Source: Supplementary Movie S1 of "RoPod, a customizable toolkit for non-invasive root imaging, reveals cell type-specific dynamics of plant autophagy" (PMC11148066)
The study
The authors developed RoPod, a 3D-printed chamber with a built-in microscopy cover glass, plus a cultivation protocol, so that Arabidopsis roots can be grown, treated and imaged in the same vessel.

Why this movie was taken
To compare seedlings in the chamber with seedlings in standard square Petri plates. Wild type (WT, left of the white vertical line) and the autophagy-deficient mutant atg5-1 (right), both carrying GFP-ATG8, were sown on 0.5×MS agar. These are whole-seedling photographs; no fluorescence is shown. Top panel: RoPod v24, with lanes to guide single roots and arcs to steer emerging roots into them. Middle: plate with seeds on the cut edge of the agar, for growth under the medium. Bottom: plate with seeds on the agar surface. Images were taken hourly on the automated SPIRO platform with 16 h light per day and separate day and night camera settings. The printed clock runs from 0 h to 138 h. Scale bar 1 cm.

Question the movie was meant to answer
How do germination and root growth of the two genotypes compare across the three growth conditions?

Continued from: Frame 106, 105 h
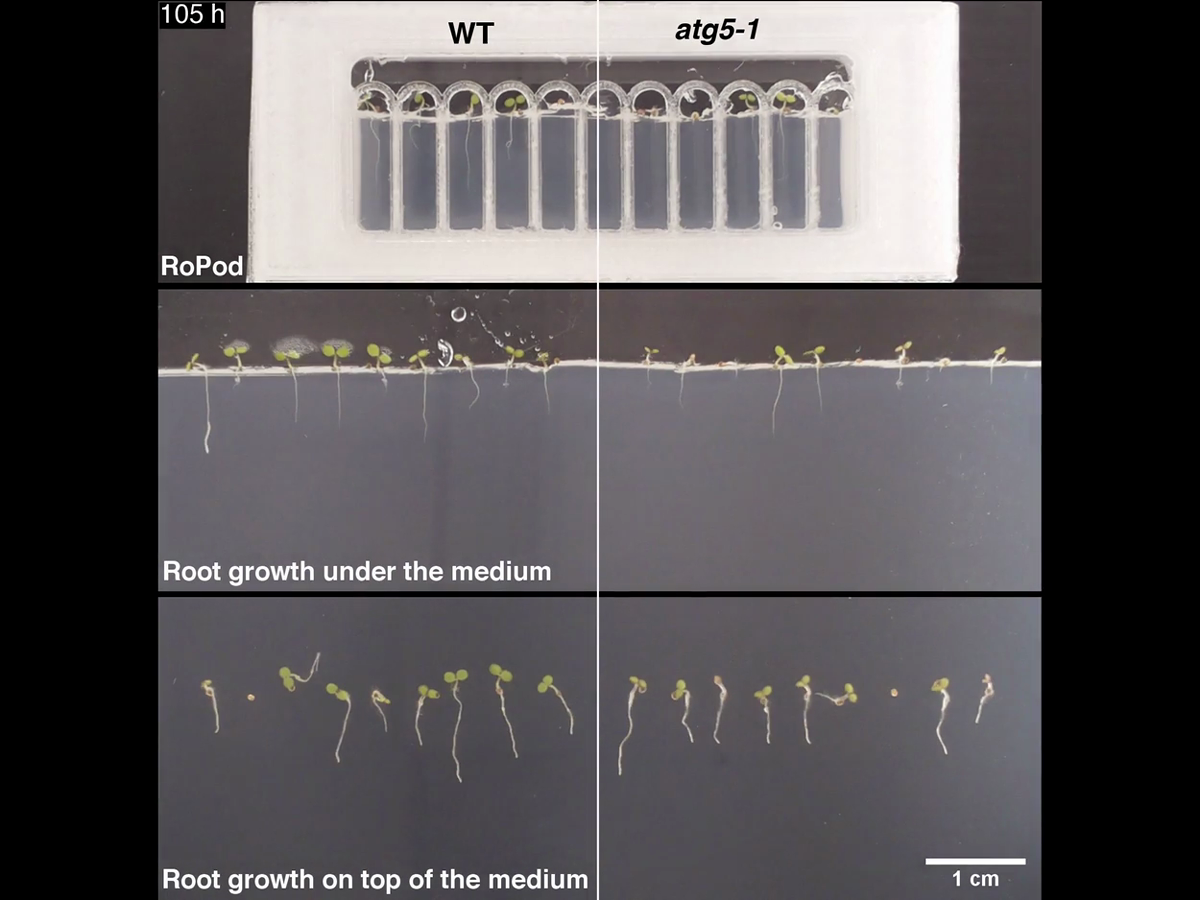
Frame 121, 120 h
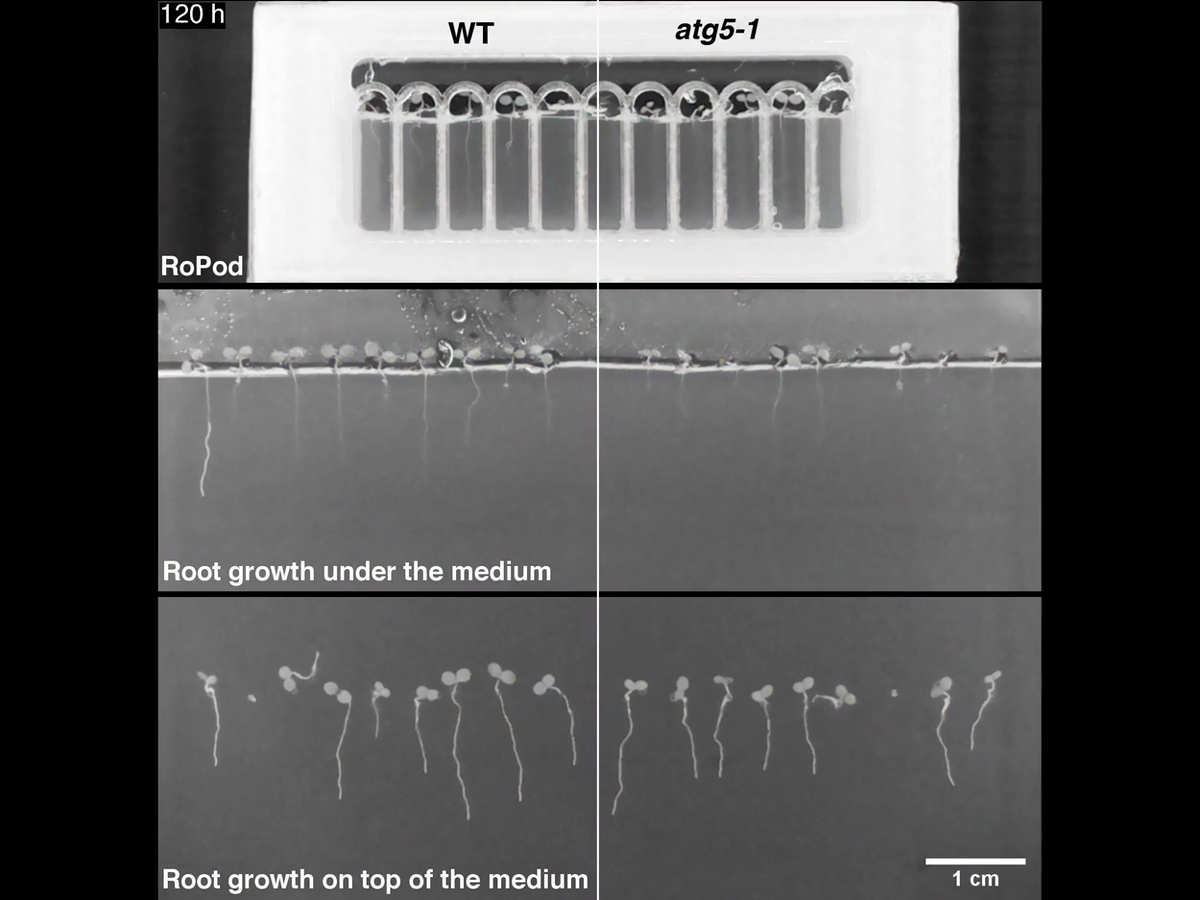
Seedlings of both genotypes spend almost the whole fifth recorded light period building roots, now probably fed mainly by photosynthesis in their open cotyledons. The pace of both lines rises by about half or more within two to three hours of lights-on and stays high. Over 15 h on the agar surface, the seventh wild-type and first atg5-1 roots each gain nearly 4 mm, against about 3 mm per 15 h at 96 h. The eighth mutant root, earlier about half as fast, gains just over 3 mm, and most anchored siblings gain roughly 3-4 mm. Losing ATG5 therefore causes no evident growth penalty here, as expected when nutrients and light are plentiful.

The third and ninth atg5-1 seedlings have spread their cotyledons, further supporting delay rather than block. The tipped-over third wild-type and sixth mutant roots lengthen little, but both tips hook downward, so they still sense gravity. The second wild-type seed gains a first pale corner by 119-120 h.

Within the agar, the deepest enclosed wild-type and mutant roots each gain a little over 3 mm, and the wild-type root now outside it about 4 mm; more mutants send roots below the edge. In the RoPod, the deepest wild-type root passes 8 mm. The leading mutant root can no longer be followed beyond about 6 mm, while another mutant lane gains a short root.

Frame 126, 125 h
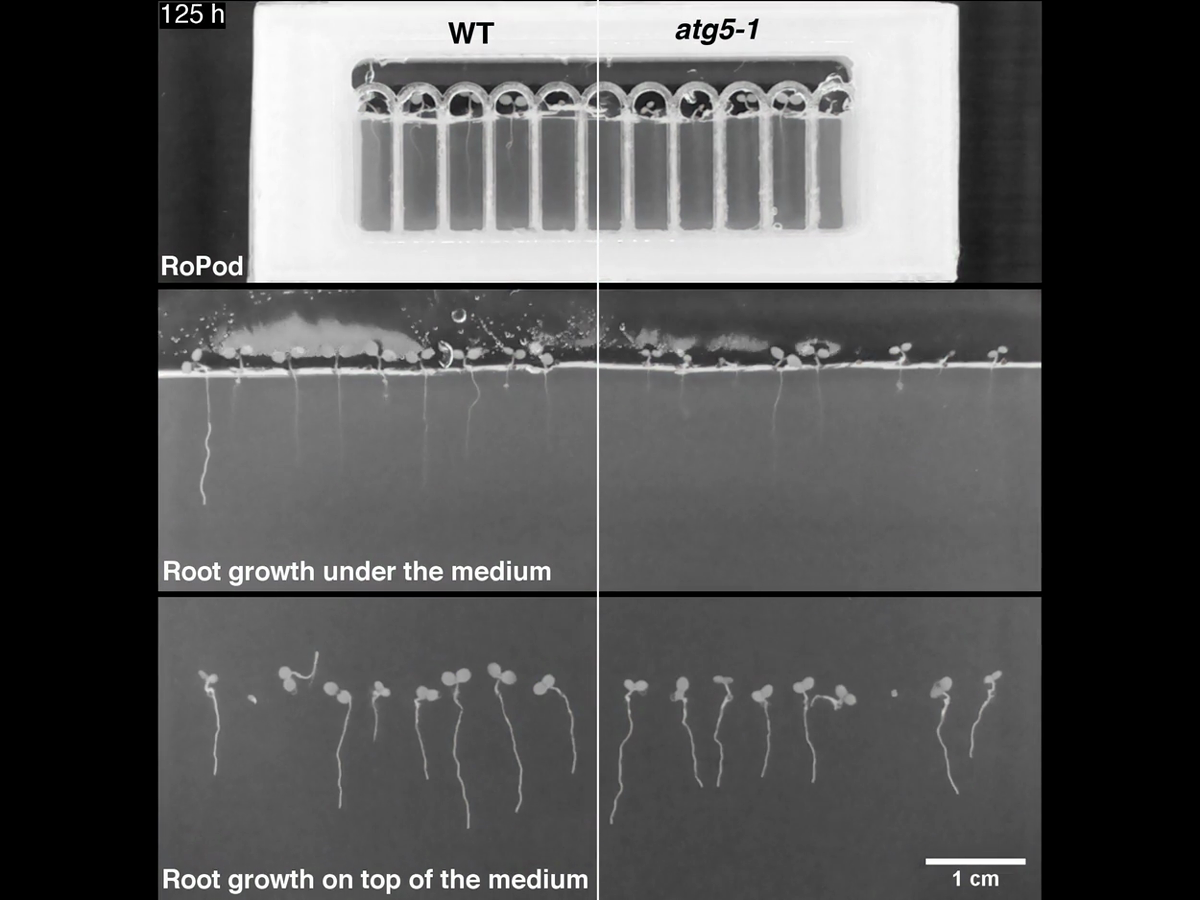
Seedlings of both genotypes continue root growth into their fifth recorded night, more slowly than during the day just ended. On the agar surface, the seventh wild-type and first and eighth atg5-1 roots each gain about 0.8-1.0 mm in five hours, and most anchored siblings gain 0.7-1.1 mm. Their daytime pace was nearer 1.1-1.3 mm per five hours. The deepest enclosed wild-type root in the agar gains about 0.9 mm.

A shared dip, clearer than in the previous night, may reflect rationing of leaf starch and reduced sugar delivery to the root tips, or a cooler dark chamber. In other work, autophagy helps cover night-time carbon needs, but atg5-1 slows no more than wild type, so starch and remaining reserves probably suffice.

The second wild-type seed, compact for almost five days, now pushes out a small radicle in the dark, leaving one ungerminated mutant seed on the surface. The fifth wild-type root gains only about 0.3 mm. The hooks of the tipped-over third wild-type and sixth mutant roots deepen slightly. RoPod lanes show no measurable advance in night images, though the leading mutant root remains visible as a thin thread.

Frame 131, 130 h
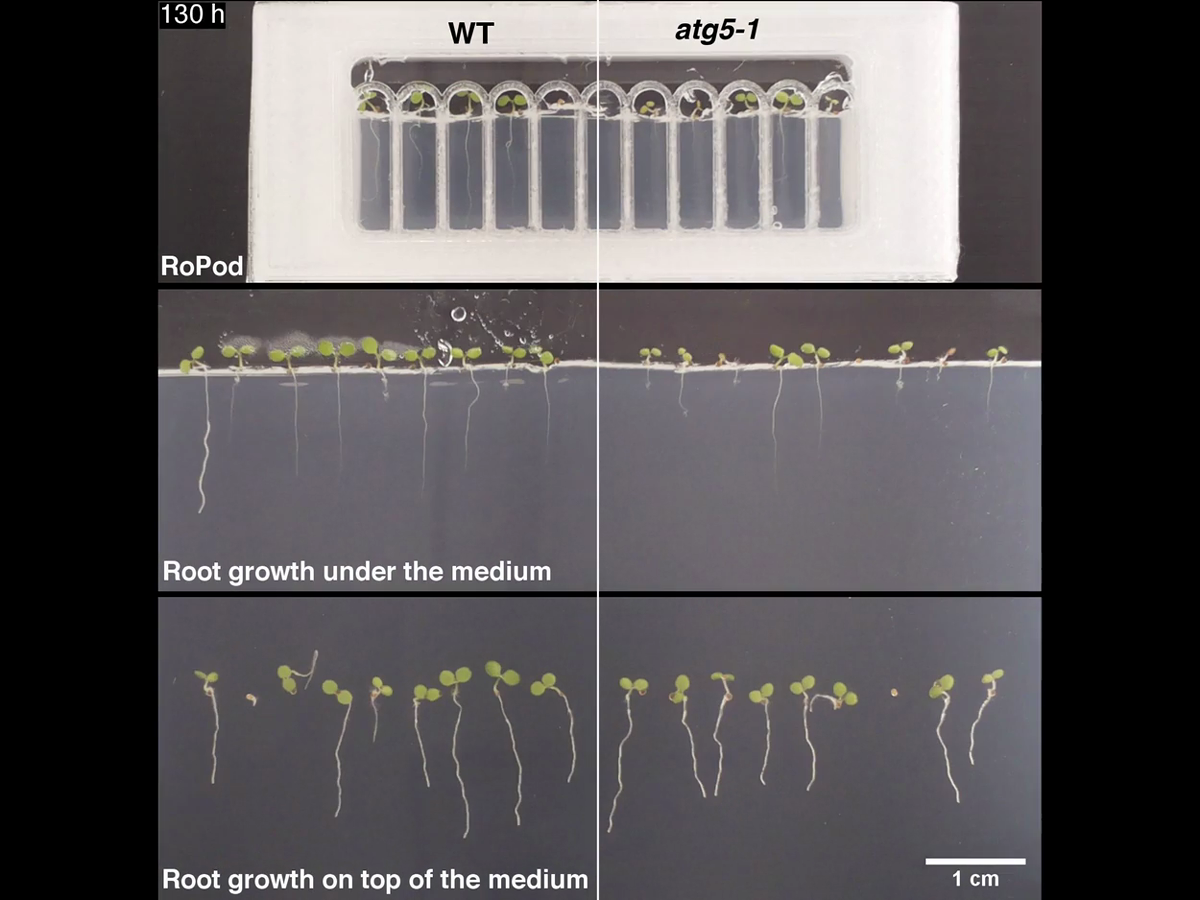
Seedlings of both genotypes finish the night and enter their sixth recorded light period (127-128 h) without an immediate growth surge. On the agar surface, the seventh wild-type root gains about 1 mm, the first and eighth atg5-1 roots about 0.8 mm, and most anchored siblings 0.7-1.1 mm, close to the earlier part of this night. The first two hours of light are probably too short for new photosynthate to reach the tips and speed cell expansion. Again, losing ATG5 carries no visible night-time cost.

The second wild-type radicle now curves downward below its coat; the seventh mutant seed stays ungerminated. The fifth wild-type root has nearly stopped. The third wild-type and sixth mutant roots both arch over and extend downward, a slow gravitropic recovery after they lost their grip.

Daylight shows roots in four wild-type RoPod lanes, the first turning sideways at about 9 mm and the third near the lane floor. One mutant lane holds a plain root of about 6 mm and others short or wall-hugging ones. At the cut edge, every wild-type seedling is green, while two mutants remain mostly tan and one seed has not germinated. The deepest mutant root nevertheless rivals the enclosed wild-type roots, which points to uneven establishment rather than slower elongation.

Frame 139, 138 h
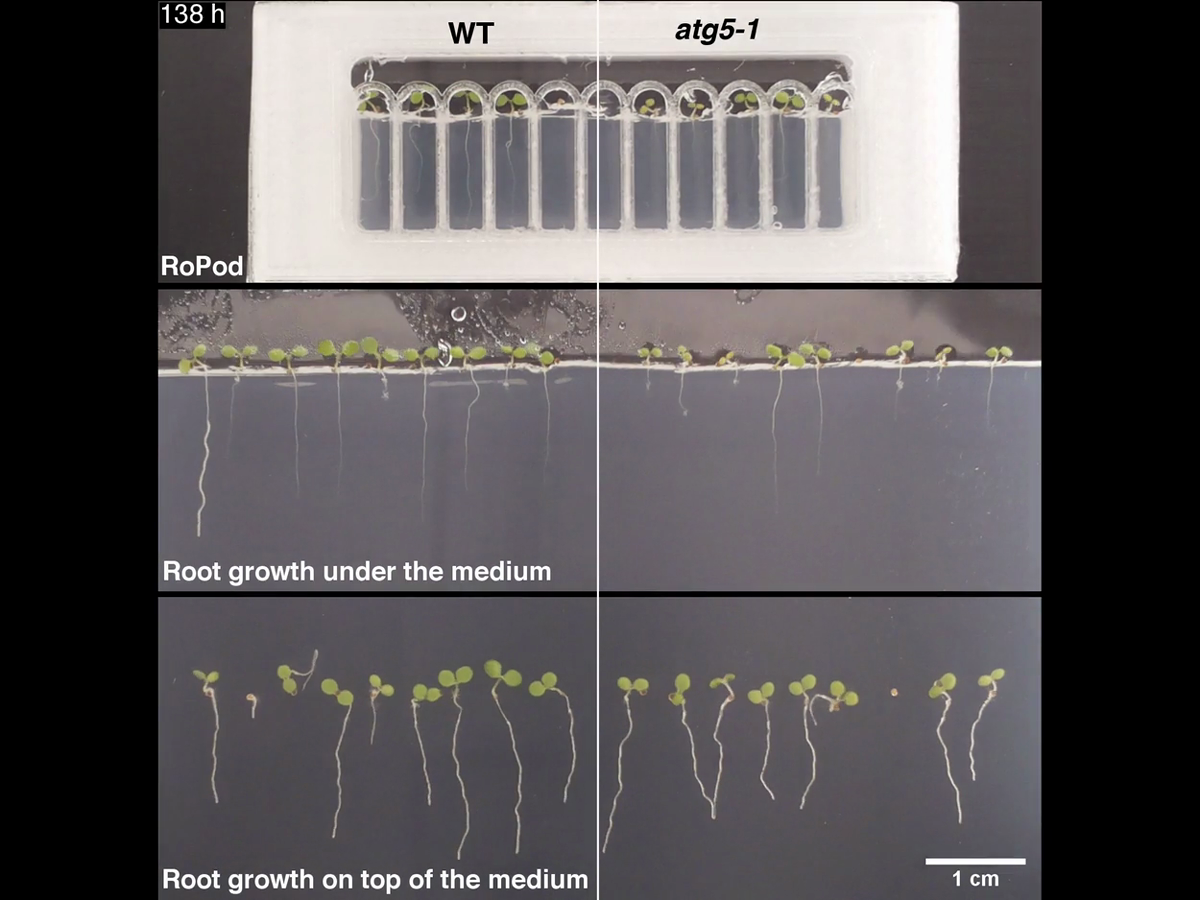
Seedlings of both genotypes recover their daytime pace, probably as new photosynthate reaches the root tips. On the agar surface, the seventh wild-type and the first and eighth atg5-1 roots each gain about 2 mm in eight hours (1.2-1.3 mm per five hours), most anchored siblings gain 1.6-2.4 mm and the eighth wild-type nearly 3 mm. This fits a carbon-limited night that affects both lines about equally, though temperature could do the same. The deepest roots enclosed in the agar gain a little over 2 mm in both and end near 15 mm.

Late starters also move on. The second wild-type radicle has grown to about 2 mm, making wild type nine of nine while one mutant seed remains ungerminated. The sixth atg5-1 and third wild-type roots lengthen downward; the fifth wild-type root stays nearly stalled. At the cut edge, two tan mutants open green cotyledons, and small RoPod mutants are greening too, again fitting delayed establishment.

In the RoPod, the third and fourth wild-type roots approach the lane floor about 11 mm down and the first has turned sideways to the wall, so the chamber now limits them. The leading mutant root is lost from view below about 6 mm. By the end, losing ATG5 has no visible cost to root elongation on or within agar, as reported elsewhere for atg5-1 without sucrose [PMC8999498].

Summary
The seedlings turn stored reserves into an anchored root, then into photosynthetic cotyledons that feed further root growth. Through about 42 h, both genotypes remain inside their seed coats. On the agar surface, the first wild-type radicle breaks out at 42-45 h and the first atg5-1 radicle at 50-51 h; by 72 h about six of nine wild-type and seven of nine atg5-1 seeds have germinated. Most roots then creep down at about 0.5 mm per five hours, and the leaders reach about 1 mm by 96 h, probably as meristems and elongation zones mature. Cotyledons green and shed their coats from about 71-80 h in wild type and about 87-105 h in most mutants. Roots gain about 1.1-1.3 mm per five hours in the fifth day, about 0.9 mm in the next night, and recover by 138 h. The longest surface roots then reach about 17 mm in wild type and 16 mm in atg5-1. Autophagy itself is not imaged, but its loss brings no lasting root-elongation cost in these probably well-fed seedlings.

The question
The movie answers partly. On the agar surface the genotypes are similar: germination reaches nine of nine wild-type and eight of nine atg5-1 seeds, and anchored roots elongate at matching rates from about 105 h. Other work also finds wild-type germination and root rates in atg5-1 without sucrose [PMC8999498]. Within the agar, the deepest enclosed roots match (about 15 mm each; a 16 mm wild-type root left the agar at 94-96 h), but seven wild-type roots exceed about 9 mm against two mutant roots, and mutant cotyledons open later. In the RoPod, three wild-type roots and one mutant root enter their lanes by 70 h and reach about 4.5 and 4 mm at 94 h, a pace like that inside plate agar. Four wild-type roots end 7-11 mm down, two near the lane floor; the leading mutant root is lost from view below about 6 mm, and the other mutants start late. RoPod thus supports growth of both genotypes. One vessel with few seeds per condition cannot separate genotype from chance.

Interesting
Roots of both genotypes slow by roughly 15-25% in the fifth night and speed up two to three hours after light returns; the fourth night shows a smaller dip and a similar rebound (96-110 h, 120-138 h). This could reflect carbon rationing or a cooler dark chamber. I am fairly sure of the dip, less of its cause. Logging temperature, adding sucrose and using starchless *pgm* mutants would test it; extended darkness would show whether atg5-1 suffers first.

Mutant cotyledons shed coats and green late although surface roots keep pace (81-105 h). Shoot establishment may depend more on autophagy than root growth, as atg5 mutants are reported to degrade storage oil less well [PMC10663143], or the seed lot may differ. The lag is fairly clear, its link to ATG5 weak. Matched seed lots, complemented lines and measurements of oil and chlorophyll would test it.

Contact with the agar shapes the path. Surface roots wave, enclosed roots run straighter, and the wild-type root that left the agar began to wave as it emerged (94-105 h); friction and root-hair anchoring are proposed causes of waving [PMC9187721]. Roots that lost their grip were swung upward or sideways as the axis straightened (79-91 h), yet both later bent down again. One wild-type RoPod root made a full loop before descending (84-105 h). I am sure of the patterns, less of the cause; varying agar stiffness and plate tilt would test touch against moisture.

